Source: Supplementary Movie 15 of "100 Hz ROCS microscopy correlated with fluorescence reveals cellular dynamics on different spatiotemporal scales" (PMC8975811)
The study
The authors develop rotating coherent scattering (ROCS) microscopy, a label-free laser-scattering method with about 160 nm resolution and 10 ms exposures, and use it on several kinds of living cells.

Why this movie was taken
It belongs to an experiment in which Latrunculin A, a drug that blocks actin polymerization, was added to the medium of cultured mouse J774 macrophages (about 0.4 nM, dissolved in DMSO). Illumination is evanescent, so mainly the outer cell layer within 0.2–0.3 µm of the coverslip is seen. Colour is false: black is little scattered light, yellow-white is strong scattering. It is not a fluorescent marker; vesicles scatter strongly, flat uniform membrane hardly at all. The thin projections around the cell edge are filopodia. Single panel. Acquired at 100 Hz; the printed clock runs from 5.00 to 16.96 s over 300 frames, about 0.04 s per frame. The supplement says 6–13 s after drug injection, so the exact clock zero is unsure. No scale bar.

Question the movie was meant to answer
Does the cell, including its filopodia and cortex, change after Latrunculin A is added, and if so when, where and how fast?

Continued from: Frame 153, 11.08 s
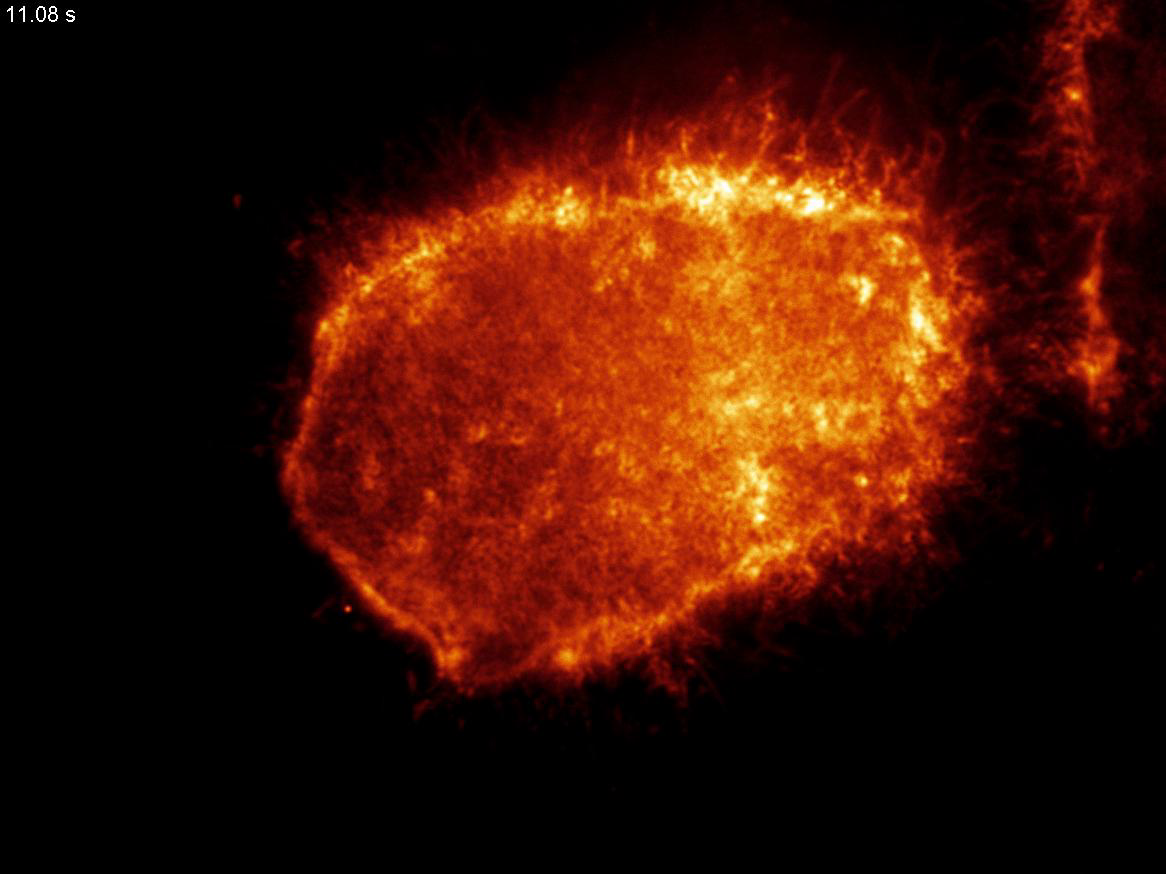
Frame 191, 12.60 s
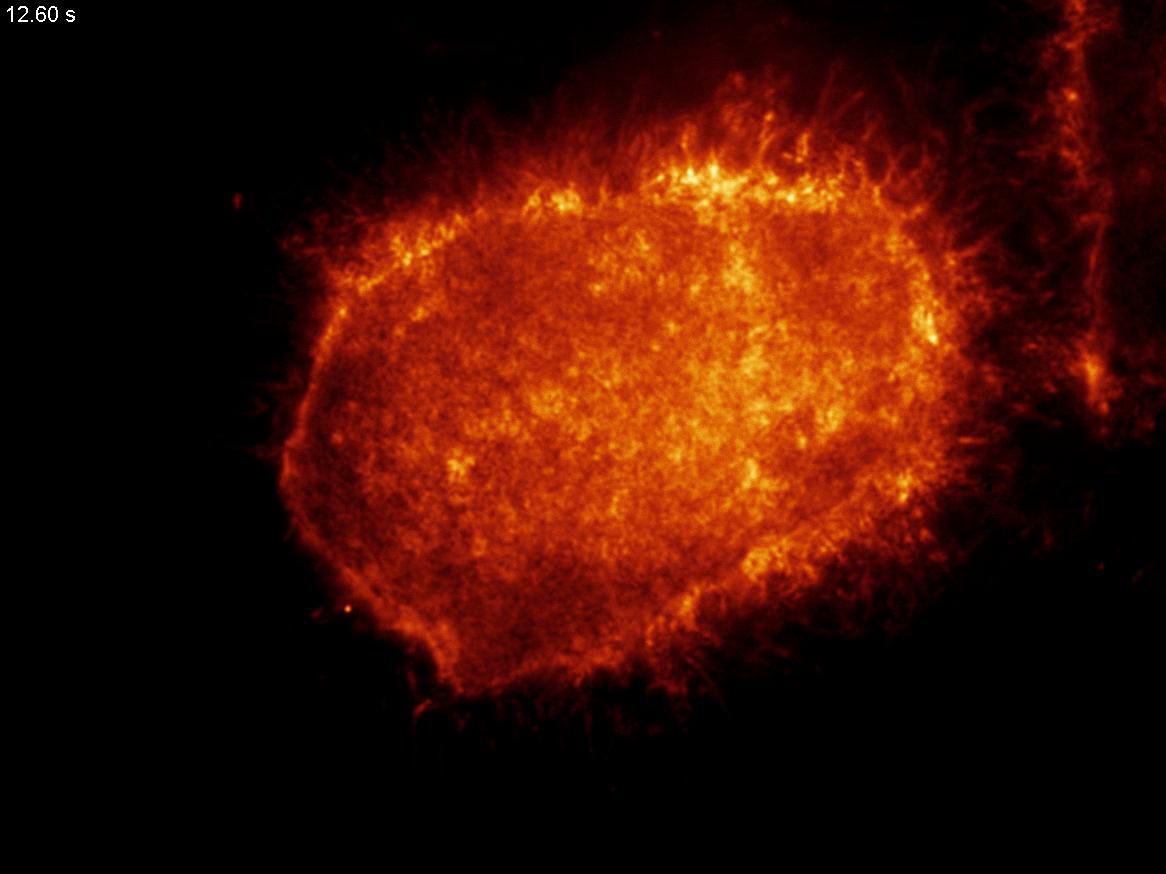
The macrophage's basal layer keeps evening out while its margin sharpens into straighter segments between anchored corners. Scattering fades in the patches facing the neighbour and rises across the middle and former dark side, probably as membrane-to-glass spacing continues to equalise.

At the upper shoulder of the free edge, the smooth rim narrows but holds its position, and from about 11.6 s a granular fringe of short processes becomes visible outside it, leaving the rim as a straight inner boundary. A similar inner edge emerges later along the lower margin toward the neighbour. The rim may mark cortex under tension between remaining attachments, while thin membrane outside it returns to contrast; because the boundary does not move inward, there is no sign of retraction here. The persistent straight edge suggests that the cortex still carries load rather than having dissolved.

A compact body on the far side brightens from about 11.8 s, probably a vesicle or cluster re-entering the illuminated layer. Upper processes persist and some bend, but long free-margin filopodia remain undetectable. The neighbour's edge also thins to a line, so the response remains shared; a drug in the medium would reach both cells, so this does not separate Latrunculin from a mechanical cause.

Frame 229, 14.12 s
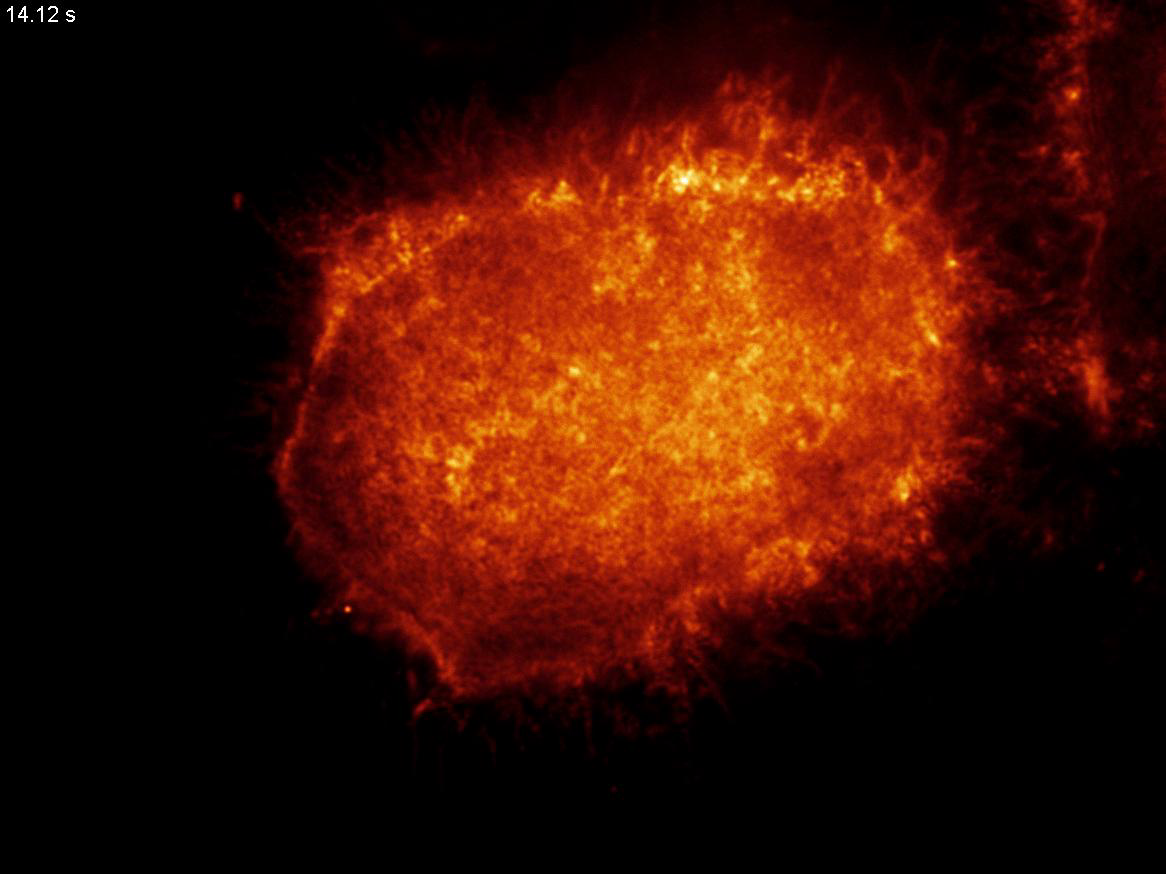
The macrophage's adherent face keeps settling: scattering rises gradually across the middle and far side, so the basal layer is still changing its spacing from the glass or its fine texture, with no sudden second event. The compact body on the far side breaks into a small cluster joined to a granular band, and another spot strengthens nearby from about 13.6 s. These are probably vesicles or membrane folds re-entering the illuminated layer, since they brighten in place.

The margins now diverge. At the upper free shoulder, the straight inner boundary persists while its granular fringe widens slightly, as expected if tension still holds it. Toward the neighbour, the lower edge loses its sharp line and spreads into a rounded, mottled patch, so the tension suggested there earlier was not sustained, or the membrane changed height.

Faint, thin shafts become clearer below the lower corner, in the same places as shafts seen before the disturbance. A stationary speck just beyond them brightens in parallel, so returning signal explains them better than regrowth, and at least some bundles there had not been lost. The outline and anchored corners hold, so Latrunculin-driven collapse remains unproven.

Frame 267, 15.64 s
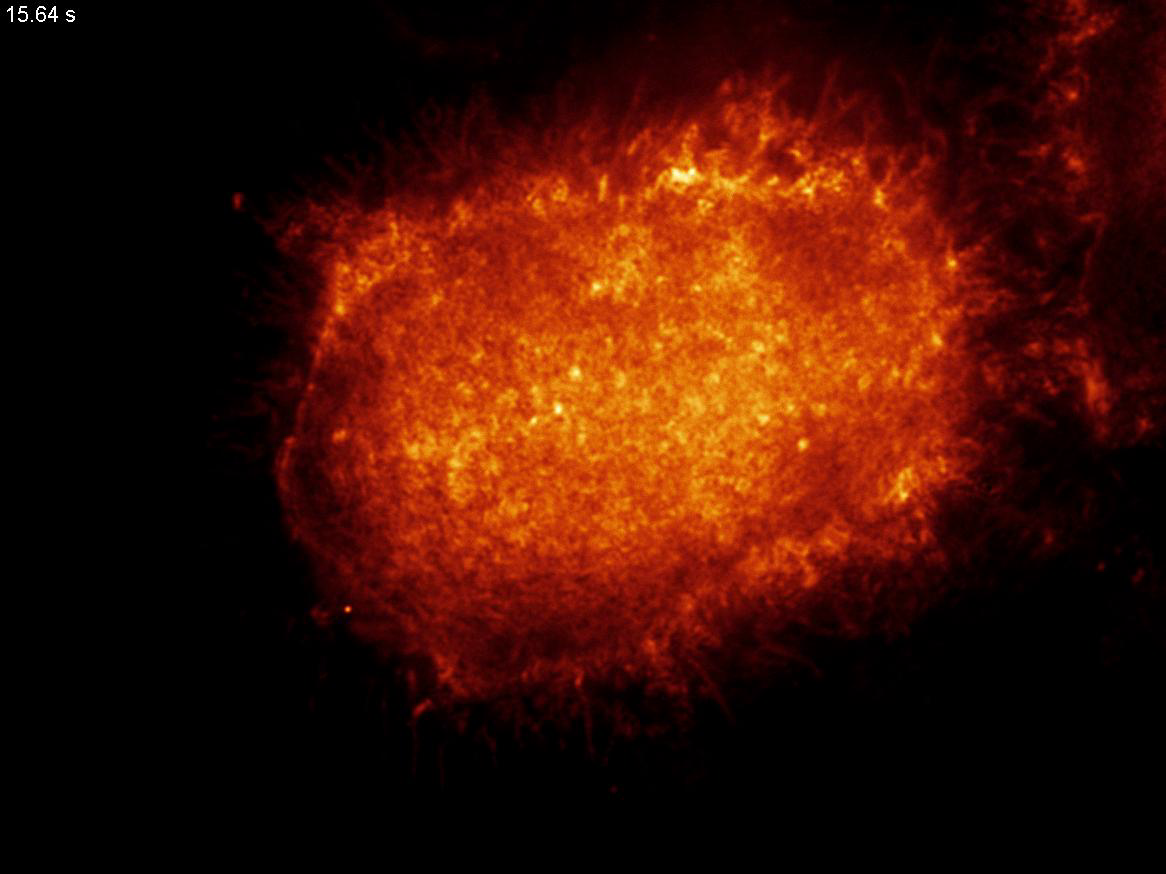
The macrophage's adherent face is partly regaining its earlier fine texture, which favours a reversible deformation over progressive actin loss. Discrete bright spots sharpen in place across the middle and toward the free edge, several from about 14.9 s, while the far-side cluster fades into the granular band. These are probably endosomes or lysosomes regaining contrast as the basal membrane settles; because they do not drift, the cytoplasm still confines them.

The straight inner boundary at the upper free shoulder softens and blends into its granular fringe, and the rim running to the lower corner fades. Membrane tension is probably easing there, or the membrane is settling back toward the glass.

Thin shafts below the lower corner become clearer in their old positions, and faint short ones show along the free margin. Stationary specks among both groups brighten in the same interval, so the shafts are probably returning to contrast rather than growing back, though some regrowth is not excluded. The outline and corners hold, with no clear Latrunculin-driven collapse.

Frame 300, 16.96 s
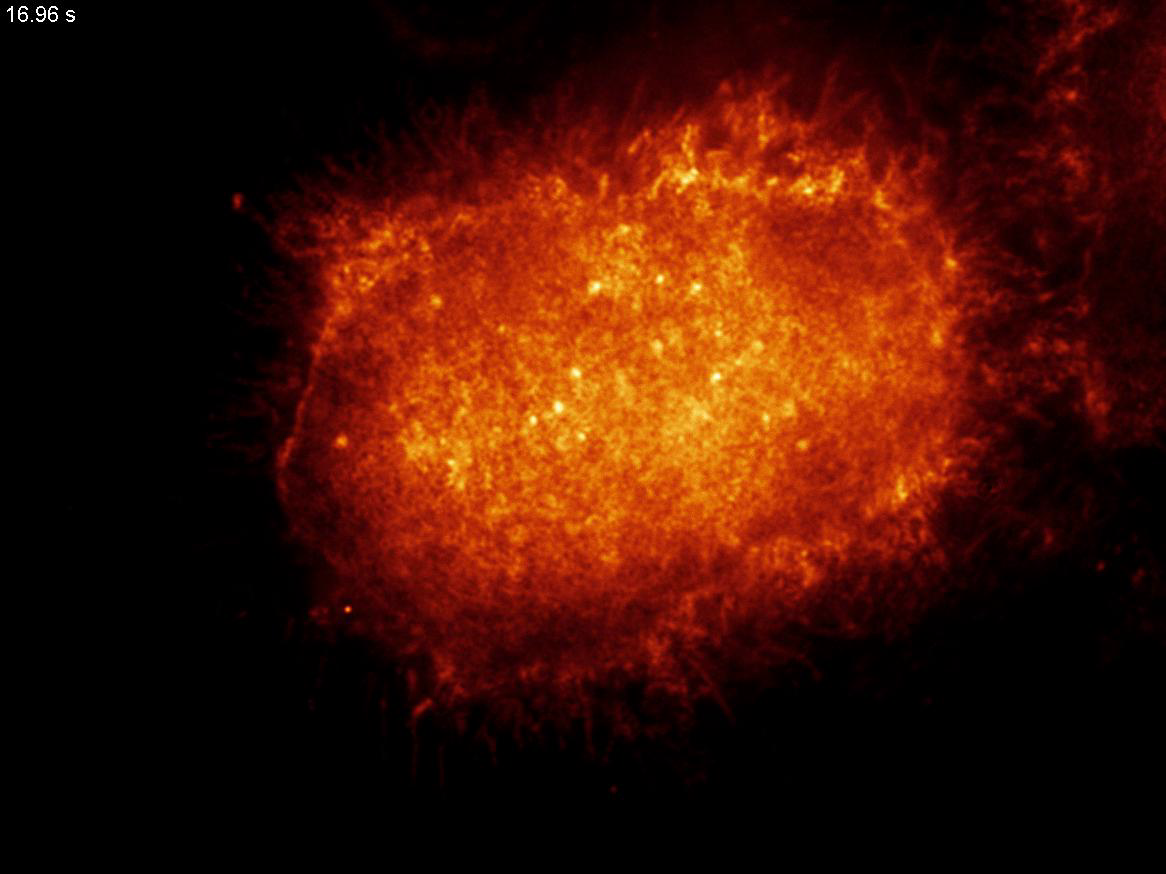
The macrophage continues its slow settling, and its basal cytoplasm looks more like its pre-disturbance state. More compact bodies, probably endosomes or lysosomes, stand out across the middle and toward the upper margin. They sharpen gradually where they lie rather than travelling in, so the membrane-to-glass distance or local interference is probably recovering while the surrounding cytoskeleton still confines them.

Residual folding also eases: the bright patches facing the neighbour soften, and the boundary at the upper free shoulder blends further into its granular fringe. A thin stretch of free-edge rim persists, so recovery is incomplete. Thin shafts remain below the lower corner, but free-margin filopodia are still shorter or fainter than at the start; specks among them are also dimmer than at first, so true shortening cannot be told from weak signal.

Overall, the cell changed abruptly near 8.5–8.6 s, peaked at about 9.2 s and partly relaxed over the next seven seconds. That course fits deformation and a change in optical contrast better than progressive actin loss. In the paper's companion recording, a cell given DMSO alone kept its structure, so the vehicle by itself is a weak explanation. Something about adding Latrunculin may have triggered the event, but loss of actin filaments is not shown.

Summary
The macrophage holds its adherent face and filopodia with actin: a cross-linked cortex resists membrane tension, and bundles stiffen the filopodia. From 5.00 to about 8.3 s this scaffold looked stable, with long filopodia fixed in place and mainly short processes toward the neighbour moving. From about 8.5 s the periphery changed abruptly. Free-margin filopodia faded from their tips inward over about 0.1 s without moving, and dense scattering then built up facing the neighbour, peaking at about 9.2 s. By 9.2–9.7 s a nearly continuous bright rim surrounded the cell and the opposite basal region had darkened, probably because membrane and cortex folded or changed height above the glass. The neighbour's edge changed too. Stationary specks between filopodia and an out-of-focus object off the cell also dimmed, so part of the fading is optical. From about 9.7 s the patches broke up, and by 12.60 s the basal layer was more even and parts of the margin had straightened. From 14 to 16.96 s compact bodies, probably endosomes or lysosomes, reappeared in place and thin lower shafts became clearer in their old positions. Recovery was partial: free-margin filopodia stayed shorter or fainter, but the cell remained attached.

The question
Partly. The cell clearly changed: little happened until about 8.3 s (5.00 and 8.04 s frames), onset was at about 8.5–8.6 s (8.64 s), the peak came about 0.7 s later (9.16 s), and partial relaxation followed over seven seconds (12.60 and 16.96 s). Filopodia faded mainly at the free and lower margins, while the cortex changed most facing the neighbour and on the opposite basal side. The movie alone does not show that Latrunculin was the cause or that actin was lost. The paper's companion recording (Supplementary Movie 16) helps: a cell given DMSO alone kept its filopodia and overall brightness for 18 s, whereas another cell given DMSO with Latrunculin abruptly lost its filopodia and fine texture within about 0.15 s. That makes the vehicle alone a weak explanation and suggests a link to Latrunculin addition, though it is one cell each and the injections may have differed. Against simple monomer starvation stand the very fast onset, the very low stated dose, the dimming of structures off the cell and the partial reversal. The neighbour's response fits either drug or flow. Injection flow or a focus, illumination or medium change could contribute, and the clock zero is uncertain.

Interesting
1. Many bright bodies vanish during the disturbance and reappear at 16.96 s close to their 5.00 s positions, about twice as many matches as chance would give. The cytoskeleton probably kept them confined while the membrane-to-glass distance changed. I am fairly confident of the positions, less so of the mechanism. Lysosome labelling with simultaneous height-sensitive imaging would test it.

2. The response is polarised: scattering facing the neighbour nearly doubles while the opposite basal area darkens. Flow could have tilted or compressed the cell, or cortical contraction could have been uneven. Confidence in the cause is low. Varying injection direction, with vehicle alone and with myosin inhibited, would separate these.

3. Filopodia differ in persistence: many upper shafts remain, free-margin ones stay faint, and lower ones reappear where they were. Specks among the faded filopodia dim and partly recover with them, so visibility changed at least partly without bundle loss; whether some bundles also shortened is open. Confidence is moderate for the pattern and low for the cause. Imaging labelled actin and membrane together, with fixed beads on the glass, for minutes and across doses, would distinguish lifting or lost contrast from disassembly.

